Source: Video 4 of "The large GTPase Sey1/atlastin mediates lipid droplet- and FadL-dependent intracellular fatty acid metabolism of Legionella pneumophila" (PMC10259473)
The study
The authors infect the amoeba D. discoideum with L. pneumophila and examine contacts between the Legionella-containing vacuole (LCV) and host lipid droplets, and whether the host large GTPase Sey1/atlastin and bacterial factors affect them.

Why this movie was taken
It is one of four live confocal movies pairing parental (Ax3) or Δsey1 amoebae with wild-type (JR32) or ΔlegG1 bacteria. This one is Δsey1 amoebae with ΔlegG1 bacteria, which lack LegG1, an effector that activates the host Ran GTPase. Amoebae were fed 200 µM palmitate overnight. Markers: P4C-GFP (LCV membrane; green), mCerulean (bacteria; blue), mCherry-Plin (perilipin, lipid droplet coat) and LipidTOX Deep Red (neutral lipid). The last two appear red and orange; which is which is not stated. Single panel, deconvolved. Scale bar 0.5 µm. Recordings last 60 s each at set times after infection; the printed clock reads 0 s in the first frame and 56 s in the last. Whether the file joins several recordings is unsure.

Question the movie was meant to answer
How do lipid droplets behave relative to the LCV over time when host Sey1 and bacterial LegG1 are both absent?

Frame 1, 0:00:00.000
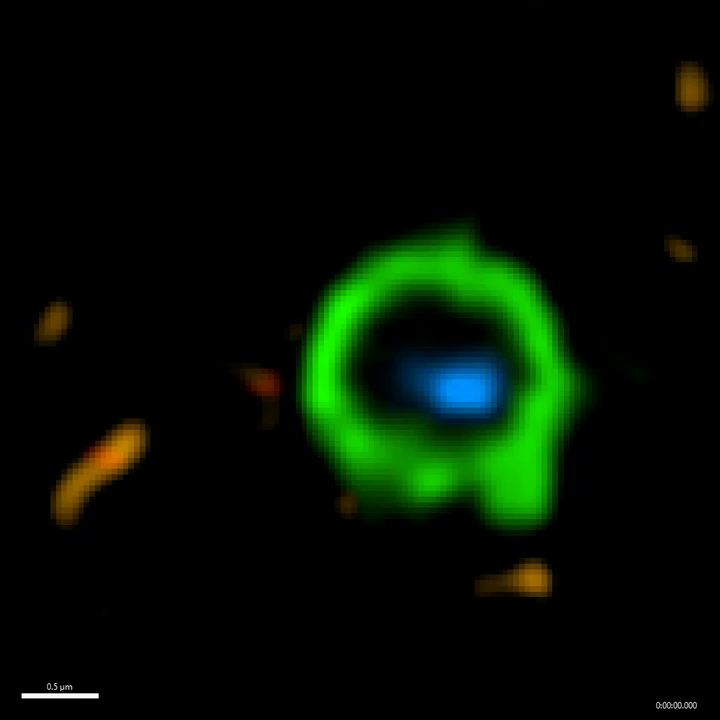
A Legionella-containing vacuole (LCV) sits inside a *Dictyostelium* amoeba: a host-derived compartment enclosing the bacterium, its membrane marked by P4C-GFP, a probe that binds PtdIns(4)P. Normally, type IV-secreted effectors turn the phagosome into this PtdIns(4)P-rich, ER-associated niche. Palmitate feeding makes the amoeba store fatty acids as neutral lipid in perilipin-coated droplets, a possible carbon source for the bacterium. Two aids are missing here. Sey1/atlastin fuses ER tubules and promotes ER remodelling around the LCV, while LegG1 activates Ran, which in other work stabilizes microtubules and supports LCV motility. The movie therefore tests whether droplets still reach and stay at the vacuole without either.

The LCV already carries a nearly continuous PtdIns(4)P coat about 1.7 µm across, so this membrane identity does not require Sey1 or LegG1. The coat thickens into lobes on one side, perhaps membrane folds or adjoining PtdIns(4)P-positive vesicles. The mCerulean bacterium appears short, probably because the optical plane cuts a rod obliquely. Most droplet signals lie apart from the LCV; one faint spot touches its edge and another lies within about 0.2 µm. Their proximity alone does not show a stable contact, and the two droplet labels overlap only in places.

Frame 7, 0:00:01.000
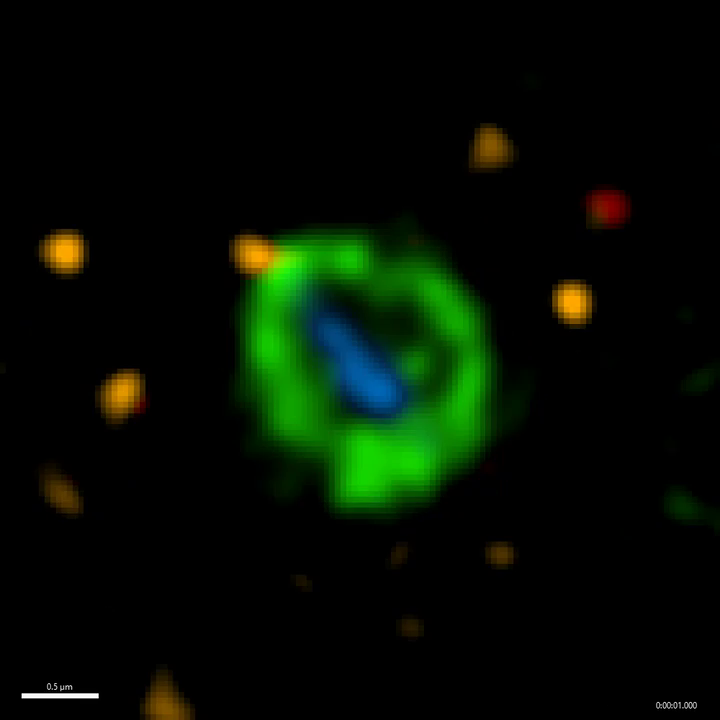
A lipid droplet now lies directly against the PtdIns(4)P-positive LCV membrane, beside one pole of the bacterium. Its stronger label abuts the P4C-GFP coat, and a little of the second droplet label lies on the LCV-facing side. So close apposition is possible without Sey1 and LegG1, but one frame cannot show tethering or lipid transfer.

I can't trace where this droplet came from. Within one nominal second the vacuole lies about 0.4 µm away and nearly every droplet has a new position. Fast cytoplasmic motion or a shift in focal plane could do this, as could a join between recordings, so I wouldn't read a speed or a docking event from it.

The bacterium now appears as a rod about 1 µm long, which fits the earlier idea of an oblique cut if this is the same LCV. The P4C-GFP coat remains around it, patchier but still lobed. A faint P4C-GFP spot inside the ring is perhaps a membrane infolding. Most droplets remain unattached.

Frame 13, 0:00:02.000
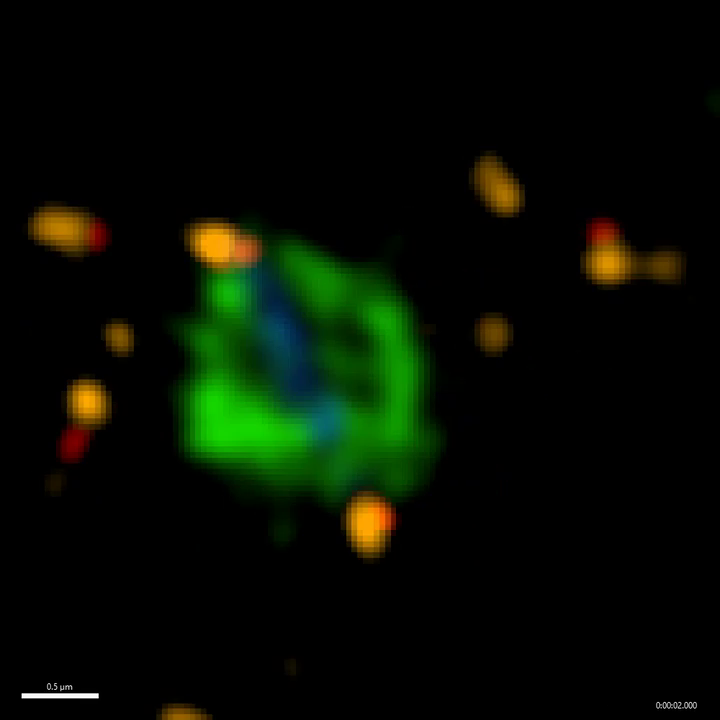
The droplet at the LCV seems to stay with it: the vacuole is displaced by roughly 0.4 µm, and a similarly strong droplet still abuts the same side, near the same bacterial pole. Droplets elsewhere shift in differing directions, so a shift of the whole field cannot explain everything. If it is the same droplet, this favours a contact that persists for about a second without Sey1 and LegG1, though shared cytoplasmic flow could also carry both.

A second droplet now abuts the LCV near the bacterium's other pole, where only faint spots lay before; it may have moved in or come into focus. P4C-GFP is sparse beside the first droplet and weaker near the second. That could mean locally less PtdIns(4)P, but a tilted vacuole could look the same; the dimmer bacterium fits a changed plane.

On several droplets the two labels now sit side by side, offset in different directions. Uneven coating or motion between channel exposures could explain this better than one fixed misalignment.

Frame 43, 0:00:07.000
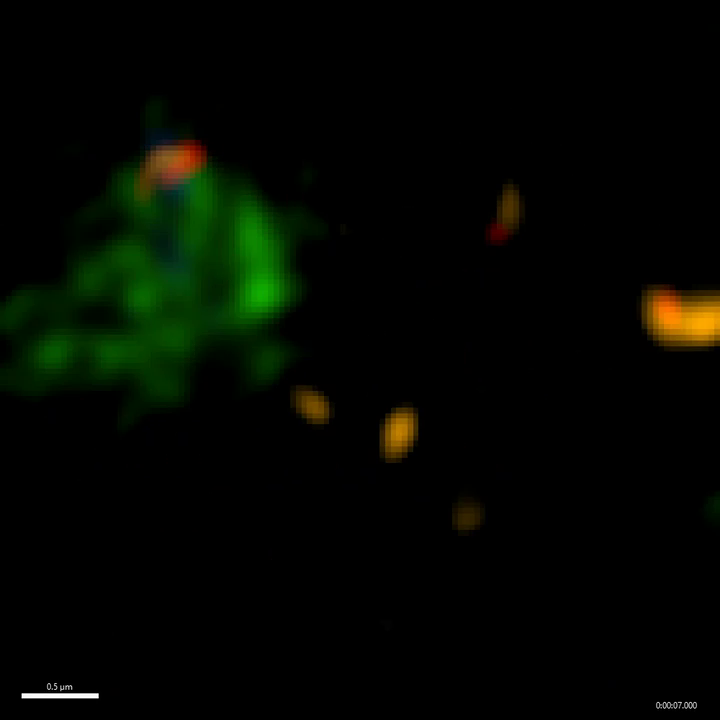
A droplet keeps its place at one bacterial pole of the LCV throughout these five seconds, while droplets farther away change position or leave view. It follows that pole as the bacterium turns roughly 15° and the vacuole drifts, which favours adhesion over shared flow. Contact lasting several seconds therefore seems possible without Sey1 and LegG1, though its molecular basis isn't visible.

The second droplet stays at or within about 0.2 µm of the opposite pole until 6 s, then is missing at 7 s. The bacterium and P4C-GFP dim together at that moment, so the vacuole has probably tilted or left focus; I wouldn't call this detachment.

The PtdIns(4)P-rich lobe narrows into a bright knob by 4–6 s, perhaps a membrane fold or attached vesicle. At 6 s the coat reaches the first droplet on both sides, weakening my earlier suggestion of local PtdIns(4)P loss. The coat's patchiness at 7 s probably reflects a grazing section rather than vacuole rupture.

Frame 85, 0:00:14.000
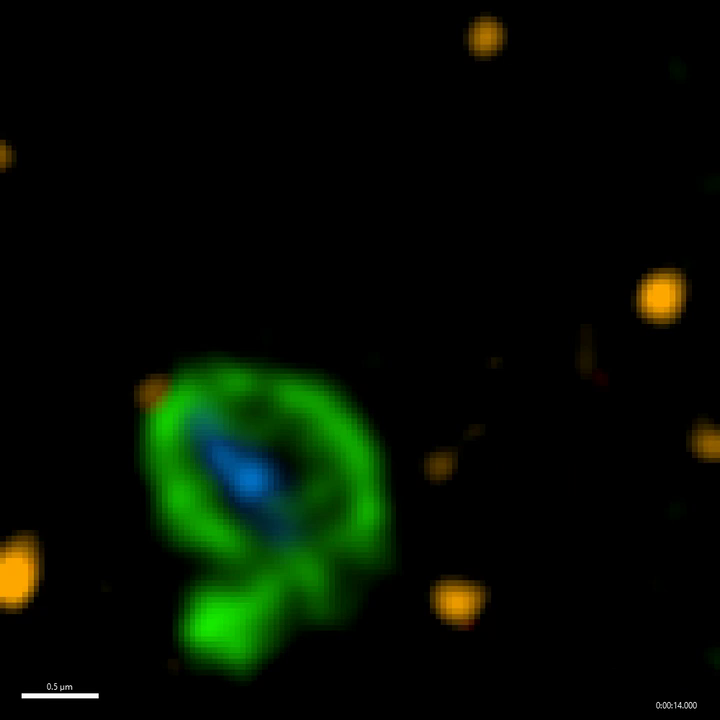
The LCV keeps a droplet at the same bacterial pole while it moves: the bacterium turns about 35° and the vacuole shifts roughly 1.5 µm, yet a droplet is at or against that pole at each second through 11 s and again at 14 s. The largest single step, about 0.8 µm between 8 and 9 s, carries vacuole and polar droplet signal the same way. At 12 and 13 s almost all LCV signal leaves focus; a faint droplet still lies beside the trace of the bacterium at 12 s but almost none at 13 s, so continuity there is inferred. This strengthens the case for adhesion without Sey1 and LegG1. The displacement alone can't separate passive flow from motor-driven transport.

Another droplet on the far flank approaches and touches the coat at 9 s, but a lasting contact isn't evident, so proximity alone probably doesn't guarantee capture.

Also at 9 s, droplet signals overlap the coat at the pole and lie between coat and bacterium. A droplet pressing into the vacuole or lying over it could produce this; at 10 s only an external one is seen.

The complete PtdIns(4)P ring at 14 s supports the grazing-section reading. The persistent bright knob suggests a connected fold or attached compartment.

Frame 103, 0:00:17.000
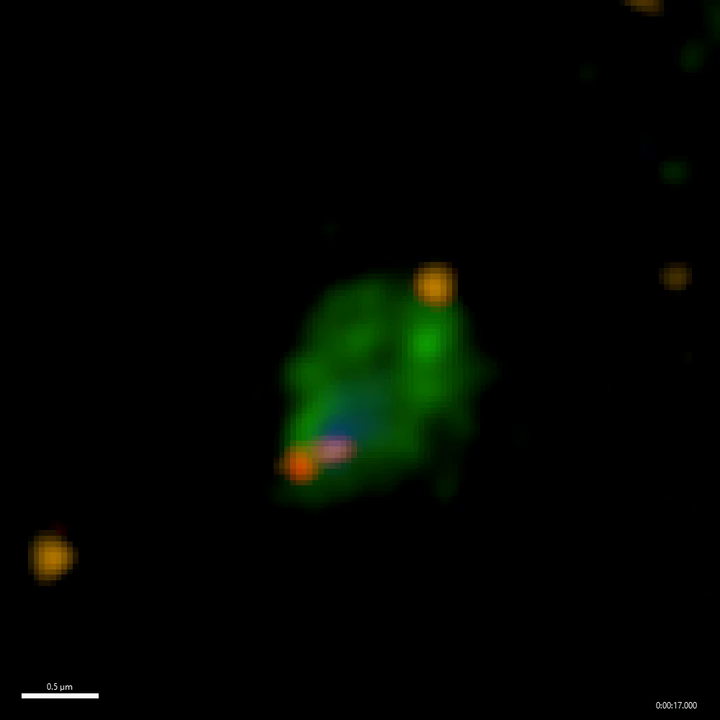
The LCV's hold on its polar droplet looks less secure than I suggested. A droplet still abuts the bacterial pole at 15 s, but at 16 s, with the bacterium and PtdIns(4)P ring sharply resolved, only a faint streak remains nearby. Focus loss therefore explains the gap less easily, though the droplet may sit just above or below the plane or have detached. A weak droplet meanwhile touches the opposite flank.

By 17 s the vacuole has shifted about 0.7 µm and dimmed, with a droplet at one edge and another pair of signals near the bacterium. One overlaps mCerulean, repeating the 9 s pattern. A droplet indenting the LCV or overlying a tilted one is probably enough to explain this; lumenal entry isn't shown. I can't match these droplets or the bacterial pole to earlier ones.

The bright PtdIns(4)P knob is a round body set against the coat at 15 s, broadens into it at 16 s and leaves view at 17 s. Young LCVs in wild-type amoebae capture PtdIns(4)P-rich vesicles from the Golgi that stay at the vacuole [PMC6299486], so a captured vesicle is as good a guess as a fold.

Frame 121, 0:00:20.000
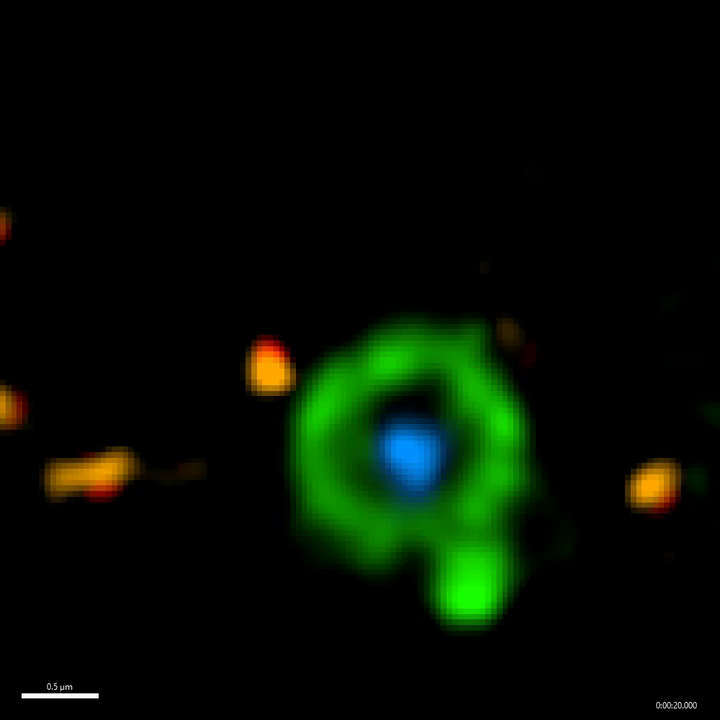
The LCV survives its dim phase with its PtdIns(4)P identity intact: its coat is only a faint, irregular sheet at 18 s but a complete ring about 1.5 µm across by 20 s. Recovery this fast fits a vacuole moving or tilting through the optical plane better than loss and rebuilding of the lipid. The bacterium returns as a compact spot, probably a rod cut nearly end-on.

Droplet contacts keep changing. Elongated droplet signals flank and partly overlap the bacterium at 18 s, and one droplet lies just inside the coat at 19 s. At 20 s the lumen holds only bacterial signal, while one strong droplet lies within about 0.1 µm of the outer coat and a faint one lies by another flank. Droplets overlying or briefly indenting the LCV remain likelier than stable uptake.

The bright PtdIns(4)P knob is back, joined to the coat across a narrow neck. A bud, fold or captured vesicle would all fit.

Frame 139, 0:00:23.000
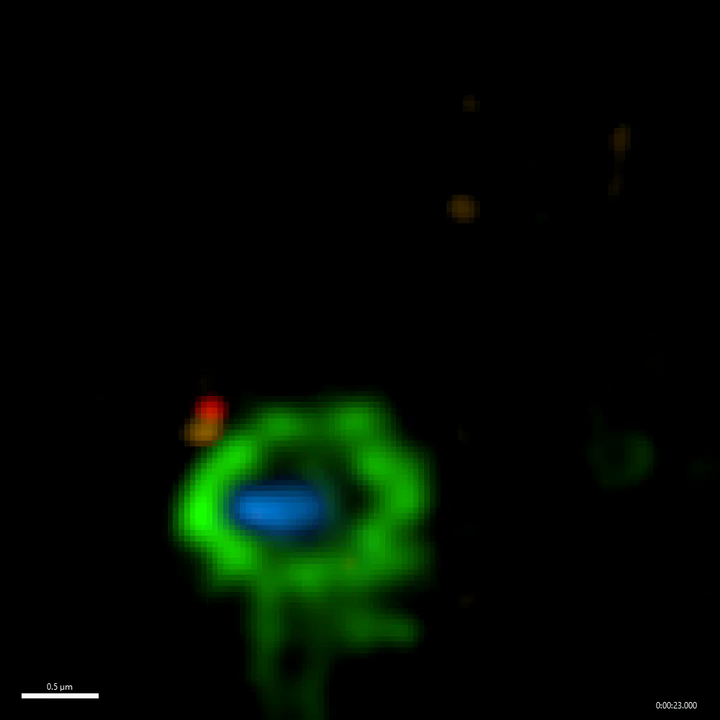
The LCV moves up to a lipid droplet, and PtdIns(4)P-positive membrane now extends from its coat. The droplet beside the vacuole stays separate at 21 and 22 s, with gaps of roughly 0.3 then 0.15 µm. It touches at 23 s, after most of the vacuole's 0.8 µm displacement has occurred in the last second. If it is the same droplet, it shifted less than the LCV, so vacuole motion, rather than droplet transport alone, can create contacts. A faint droplet meets the opposite flank at 21–22 s but isn't clear there at 23 s, again suggesting brief association.

The bright knob tapers through 22 s, then two faint strands about 0.3 µm apart reach at least 0.8 µm from the coat, beside a shorter branch. They could be walls of an attached tubule or vesicle, weakening a simple fold; passing plasma or Golgi membrane, which P4C can also mark, remains possible. A separate small PtdIns(4)P ring lies about 1 µm away.

The bacterium lengthens from a spot to a 0.6 µm profile, supporting the end-on reading.

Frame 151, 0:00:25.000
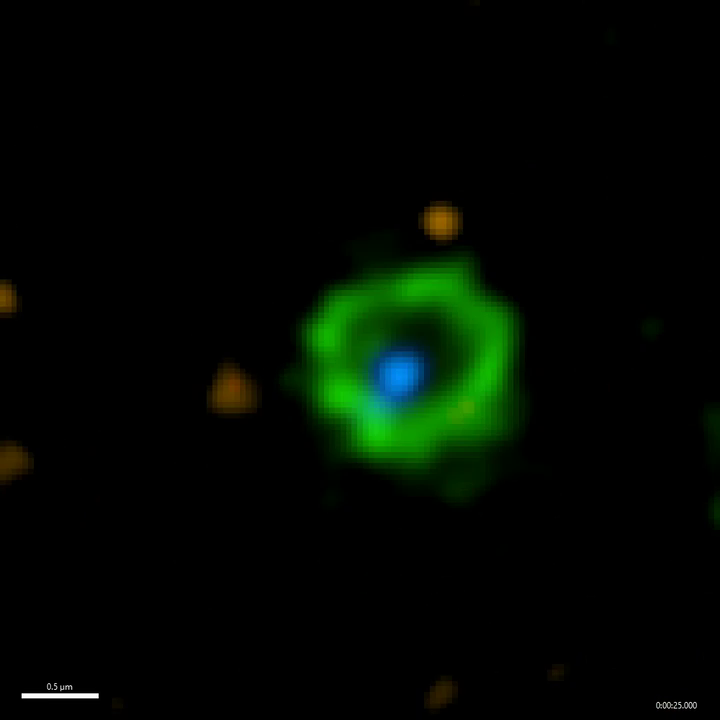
The LCV moves away from the droplet it had just met, so that contact was probably brief and weakly held. The vacuole travels about 0.55 µm in each second, while the likeliest match for that droplet shifts much less. The gap between them is about 0.15 µm at 24 s and 0.3 µm at 25 s. The droplet's label balance also changes, so its identity isn't certain. Another droplet abuts a different flank at 24 s but lies about 0.1 µm off by 25 s.

A faint droplet-label spot behaves differently: it overlaps the coat at nearly the same place for all three seconds while the LCV moves 1.1 µm. It could be a small adherent droplet, though weak background signal in the coat could look similar.

The PtdIns(4)P strands are gone by 24 s, leaving a faint tail, so they detached, retracted or left focus. My attached-tubule idea gains no support. The bacterium goes from a slanted rod to a compact spot inside a complete ring, which again fits the vacuole tilting.

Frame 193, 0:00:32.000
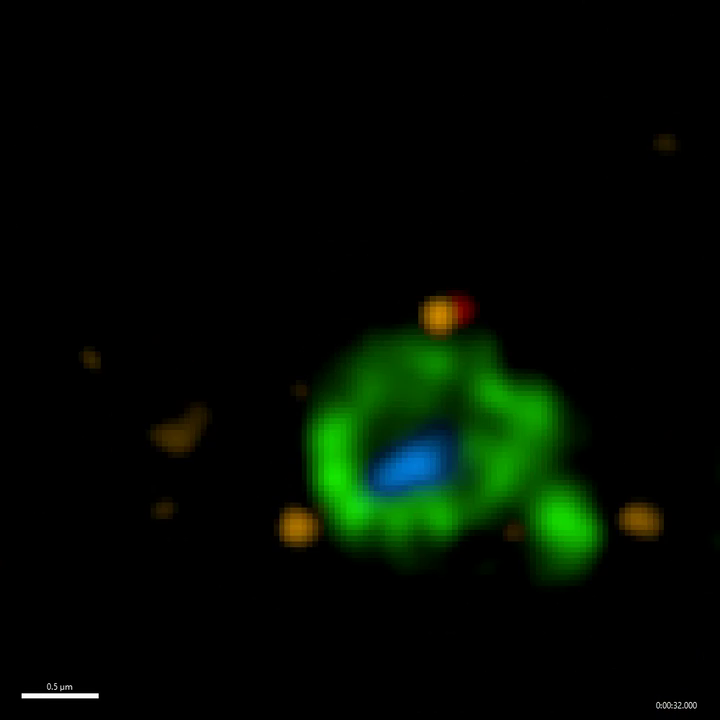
The LCV wanders back and forth more slowly and repeatedly tilts or moves vertically, while its droplet contacts keep changing. It now covers roughly 0.1 to 0.4 µm per second and reverses course: it is about 0.5 µm from its 25 s position at 28 s, then drifts partly back. The PtdIns(4)P coat is small or patchy at 26 and 28–31 s but a complete ring about 1.6 µm across at 27 and 32 s, again fitting grazing sections better than membrane loss.

A droplet is seen on the same flank from 28 to 30 s, strengthening as the coat fades, so a few seconds of contact is possible without Sey1 and LegG1. It may be one droplet coming into focus, or successive ones. By 31 s that flank is clear and a weaker droplet instead overlaps the opposite side of the coat. At 32 s droplets abut the coat at two other sites and a faint spot sits near the knob's neck. These could be exchanges or new optical sections.

The PtdIns(4)P knob reappears at 27 s broadly joined to the coat, and at 32 s beyond a narrow neck. Its recurrence restores some support for an attached compartment; fission isn't shown.

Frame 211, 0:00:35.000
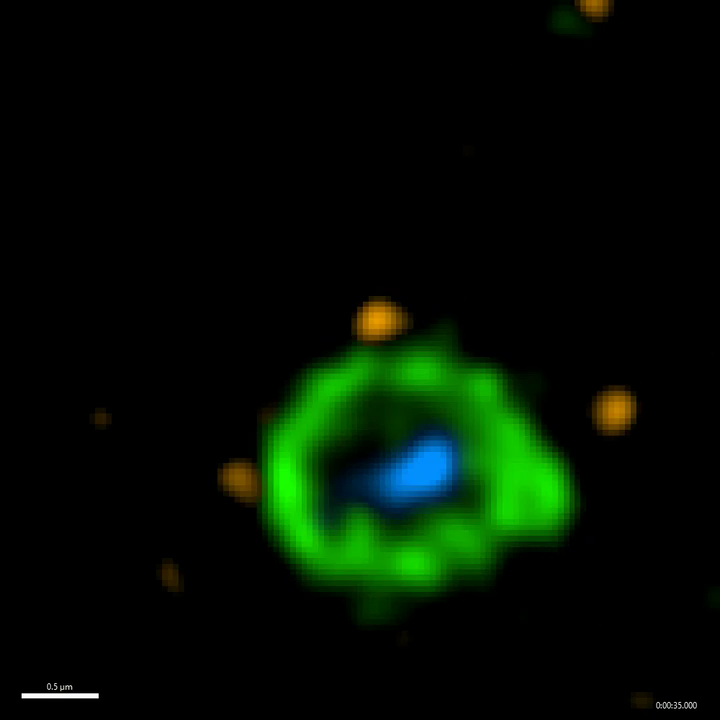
The LCV drifts and tilts more slowly, yet its droplet contacts still turn over, so vacuole tumbling can't explain all of the earlier exchanges. From 33 to 35 s the vacuole moves only about 0.15–0.2 µm per second and its coat turns by less than 10° per second, with a complete PtdIns(4)P ring and a tapered bacterium that swings only about 12°.

Two droplets touch one flank at 33 s. By 34 s that flank carries only a faint trace, with a droplet about 0.4 µm off, and at 35 s one abuts it again. Small droplets probably jostle against the coat or cross the thin optical plane. Another flank has a droplet at or within about 0.1 µm of the coat every second, though its brightness and shape vary; one sliding droplet or successive visitors would fit.

The PtdIns(4)P knob loses its narrow neck and sits broadly against the coat from 33 s. It may have settled against the vacuole, but fusion isn't shown. A short protrusion opposite the droplet-bearing flank lasts from 33 to 35 s, perhaps a small tubule or docked vesicle.

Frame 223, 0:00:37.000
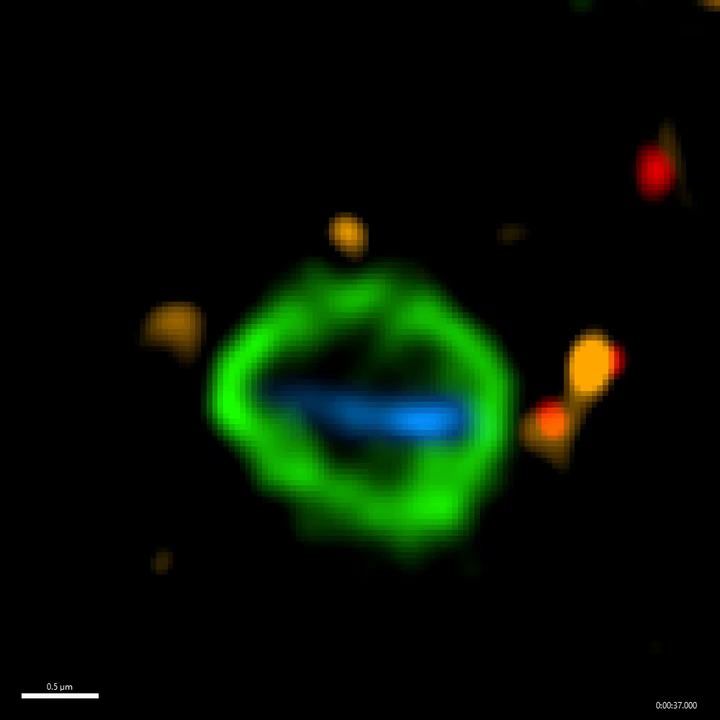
The LCV starts moving again, and droplets on several sides move with it. It drifts only about 0.15 µm by 36 s, then 0.4 µm in the next second. The brightest droplet shifts about 0.3 µm in much the same direction, and droplets ahead of the vacuole are not overrun. Shared cytoplasmic flow probably explains this better than vacuole transport alone.

Contacts remain brief: a two-lobed droplet touches one flank at 36 s but lies about 0.15 µm off by 37 s. A cluster reaches the opposite flank, ending with a droplet within 0.1 µm of the coat beside one bacterial pole. A bridge joins it to the brightest droplet, so droplets may cluster together more readily than they adhere to the LCV, though blur could bridge neighbours.

The bacterium lengthens to about 1.3 µm and swings roughly 40° after 36 s, fitting a rod tilting into the plane. The PtdIns(4)P knob shifts around the LCV and flattens into a thickened patch of coat; merging and a changed section both fit.

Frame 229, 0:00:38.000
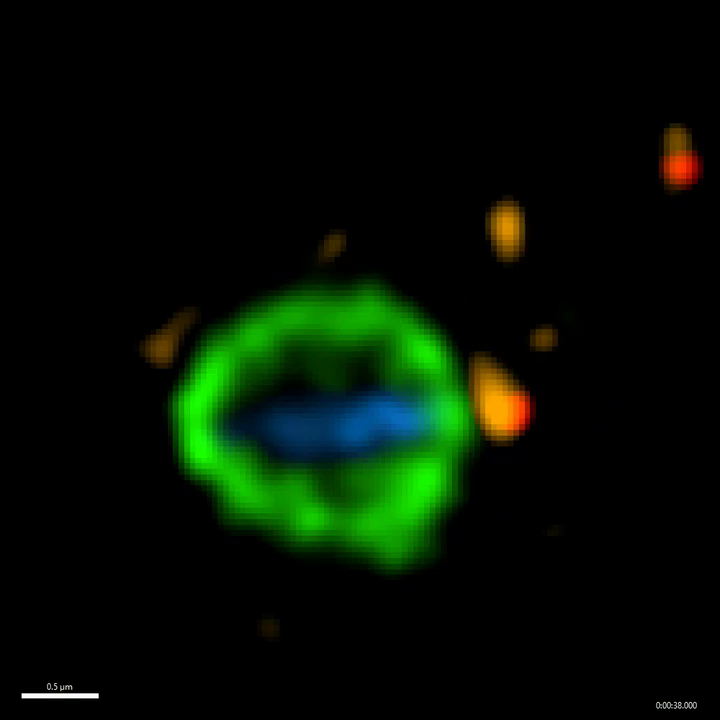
The LCV keeps drifting, about 0.25–0.3 µm, and a strong droplet now touches its coat beside the bacterial pole where the cluster had gathered. Its label pattern best matches the brightest droplet of the pair at 37 s, which would then have covered about 0.6 µm, more than the vacuole, in much the same direction. If so, the droplet caught up with the LCV, so a droplet can probably reach the vacuole without Sey1 and LegG1. Only one strong droplet remains, so its neighbour has left focus, overlapped it or fused; this frame can't tell which.

Shared flow looks more local than I proposed at 37 s: two weaker droplets on other flanks shift slightly with the LCV, but one farther away hardly moves and the most distant shifts the opposite way.

The PtdIns(4)P ring stays complete and its thickened patch persists, with no knob visible. The bacterium keeps its length and dims, consistent with a slight tilt.

